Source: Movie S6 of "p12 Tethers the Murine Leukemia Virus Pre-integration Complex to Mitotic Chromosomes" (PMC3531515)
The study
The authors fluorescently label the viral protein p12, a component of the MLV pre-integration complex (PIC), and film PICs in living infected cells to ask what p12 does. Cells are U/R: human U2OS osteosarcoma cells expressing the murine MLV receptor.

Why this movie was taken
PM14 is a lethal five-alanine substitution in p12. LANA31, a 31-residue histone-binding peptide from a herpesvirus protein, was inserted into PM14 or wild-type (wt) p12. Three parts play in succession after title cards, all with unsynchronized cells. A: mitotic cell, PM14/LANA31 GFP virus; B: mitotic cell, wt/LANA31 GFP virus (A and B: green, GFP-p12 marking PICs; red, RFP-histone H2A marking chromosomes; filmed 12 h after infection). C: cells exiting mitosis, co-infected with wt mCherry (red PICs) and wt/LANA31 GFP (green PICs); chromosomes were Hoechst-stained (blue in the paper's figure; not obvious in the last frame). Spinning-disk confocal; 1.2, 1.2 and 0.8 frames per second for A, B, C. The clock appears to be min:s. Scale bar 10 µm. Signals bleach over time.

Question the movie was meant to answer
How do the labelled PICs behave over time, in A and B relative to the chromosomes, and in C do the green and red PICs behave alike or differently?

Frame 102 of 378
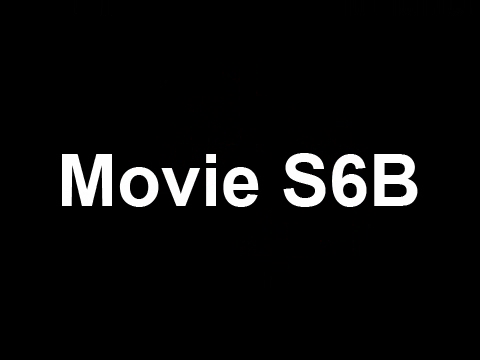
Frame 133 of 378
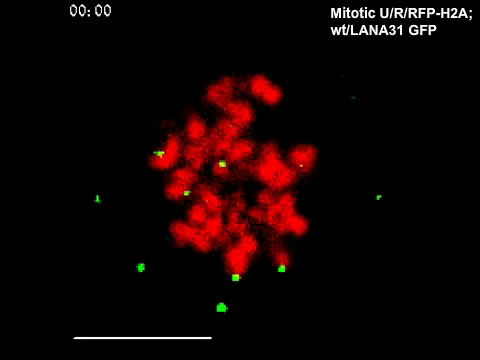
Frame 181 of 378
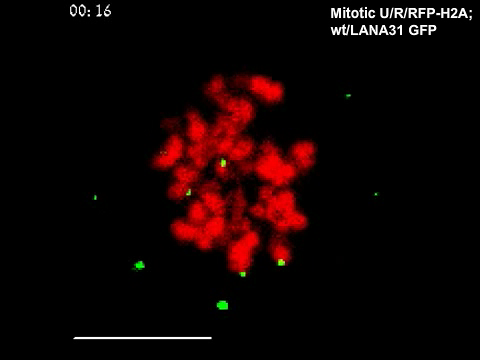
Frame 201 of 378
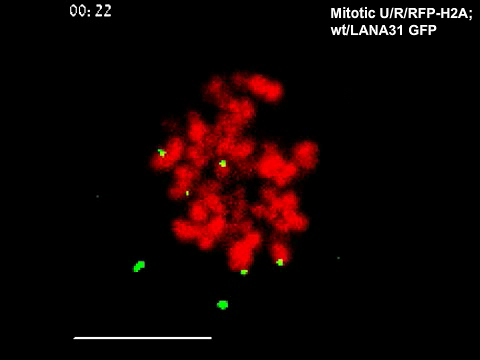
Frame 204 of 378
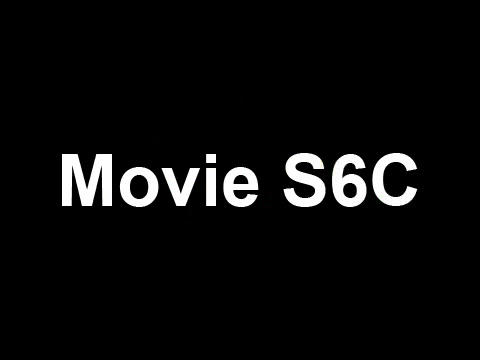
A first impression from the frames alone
The off-chromatin complexes lie on one circle about 10 µm from the rosette's centre, as if on the cortex or surface of a rounded mitotic cell. Seen by eye: the four clear off-chromatin complexes and the fainter flickering one all lie about 9.6-10.6 µm from the rosette's middle, in different directions, and keep those places for 22 s. Few or none lie in the zone between this circle and the chromosome tips. Established: mitotic cells round up, and a diameter near 20 µm is plausible for U2OS. Inference: these may be virions or endosomes at the cell edge, not PICs that failed to bind. If so, nearly every PIC able to reach chromatin in this slice was bound, so binding would be more efficient than 'five of nine' suggests. Five points are few, and the cell edge is unmarked.

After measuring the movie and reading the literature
Unbound virus dots ring a dividing cell
In one dividing cell, the five virus dots that are not on the chromosomes lie about 10 µm from its centre, near where the cell's edge is expected, and four hold still, so they may be particles at the cell surface, but nothing in the movie marks that surface.

No test in these files can place the dots at the membrane: there is no membrane or envelope label, and the background is erased. What follows is pattern plus inference.

The pattern is real, in one cell. The five virus dots away from the chromosomes lie 9.5-10.5 µm from the rosette's centroid; the chromosomes reach 7.8 µm. A fitted circle has radius 10.1 µm and residual 0.27 µm. Four of the five shift only 0.03-0.08 µm between frames, much like chromosome-bound dots; the fifth is faint and flickers. Random placement gives so outlying a set with probability 0.007 to 0.09, depending on assumed cell size.

Some evidence favours the cell edge. Lamin A outlines mitotic cells in other movies: two arrested cells measure 19.1 and 20.8 µm, close to the circle's 20.2, and one carries two still dots within 0.6 µm of its edge. S2F has three still dots at 9.6-10.3 µm, and one S4A cell has one. Non-docking PM14 dots usually move more.

Other measurements speak against it. A ring of several dots repeats in only 1 of 5 other wt mitotic cells measured; the two S4C chromatin masses have dots at widely scattered distances. Still edge dots are clear in 1 of 5 lamin-outlined cells; other near-edge dots move, and cell width runs from 14.6 to about 25 µm. In S6A, the sister part, both off-chromatin dots move, and 3 of 11 PM14 tracks in S5C are nearly still. PM14 dots also crowd a similar zone, because chromosomes fill most of the cell.

I put surface or just-under-surface particles at about 55%, geometry alone at 20%, and fused cores held in the outer cytoplasm at 20%.

The source paper displays this very cell in Fig 6A, and outlying dots in Figs 7, S1B and S2A, but in the passages read does not say where they sit. A 2015 paper with the same type of labelled virus in the same parental cells found MLV on the plasma membrane of mitotic cells, with 33% of puncta internal at 75 minutes. That makes surface particles an ordinary possibility. By 24 hours, in interphase cells, label and envelope dye had separated, which counts against unfused virus persisting.

So the observation stands for this cell. Its cause is open, and the suggestion that binding is more complete than half rests on one slice and an unproven location. An envelope dye plus membrane marker at 12 hours would decide.

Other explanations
1. Geometry alone (about 20%): tips reach 7.8 µm and the cell probably ends near 10-11 µm, so any unbound dot has a narrow ring to occupy. For: moving PM14 dots in S5C also lie at 6.9-10.5 µm. Against: P = 0.007-0.016 for the tightest assumed cells, but up to 0.09 for larger ones; PM14 dots also occupy 7-9 µm.
2. Post-fusion cores held in the peripheral cytoplasm or cortex (about 20%). For: stillness; 12 h age; possible post-fusion cores with limited displacement are described. Against: PM14 dots usually move more; I know of no cortical tether (general knowledge, not searched). Not excluded.
3. Virions stuck to the glass (about 5%). For: stillness; such virions exist in S1. Against: a rounded cell's chromosomes normally sit microns above the glass (general knowledge; focal height not given), and there are no lasting dots beyond 11 µm in this frame.
4. Display artefact: clipping may hide dim complexes in the gap, but cannot create fixed bright dots; Fig 6A shows the same dots.

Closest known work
Nearest: PMC4650138 (opened, passages): GFP-p12 MLV with DiD-labelled envelope in U/R/EMTB-mCherry cells. MLV binds the membrane of rounded mitotic cells; 33% of puncta internal at 75 min against 86% in interphase; about 70 at the membrane per mitotic cell. Same: virus label, parental line, mitotic surface particles. Differs: nocodazole arrest, early times, wt virus, labelled microtubules and envelope. Left as new here: only a ring of five outlying dots at 12 h in one unsynchronized wt/LANA31 cell, with location unproven.
PMC2978732 (opened, passages): Myc-p12 in cytoplasm and near chromosomes of dividing cells; glass virions keep MA with p12, whereas p12 in infected cells lacks MA: a way to tell unfused virions apart.
PMC6021111 (opened; word search for plasma membrane, cell surface, periphery, endosome, unfused gave no match): p12 and CA on mitotic chromatin.
PMC2762461 (not opened; abstract): double-labelled particles with ecotropic MLV Env to detect fusion.

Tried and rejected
Search for a cell outline in faint background of S6A and S6B: only compression blocks. Random-placement test: moderate and dependent on assumed cell size. Ring as a stand-alone sign of membrane: rejected, since moving PM14 dots occupy a similar zone. Stillness as a clean separator: rejected, since 3 of 11 S5C tracks overlap and S6A's off-chromatin dots move. Ring in S4C: absent. S4B, exiting mitosis: outer dots at 7.8-10.9 µm, not a clean ring. Gap test in S2F and S4A: not clean, because detections at 1-8 µm include rosette gaps and chromatin margins. S6A: two off-chromatin dots, too few for a circle.

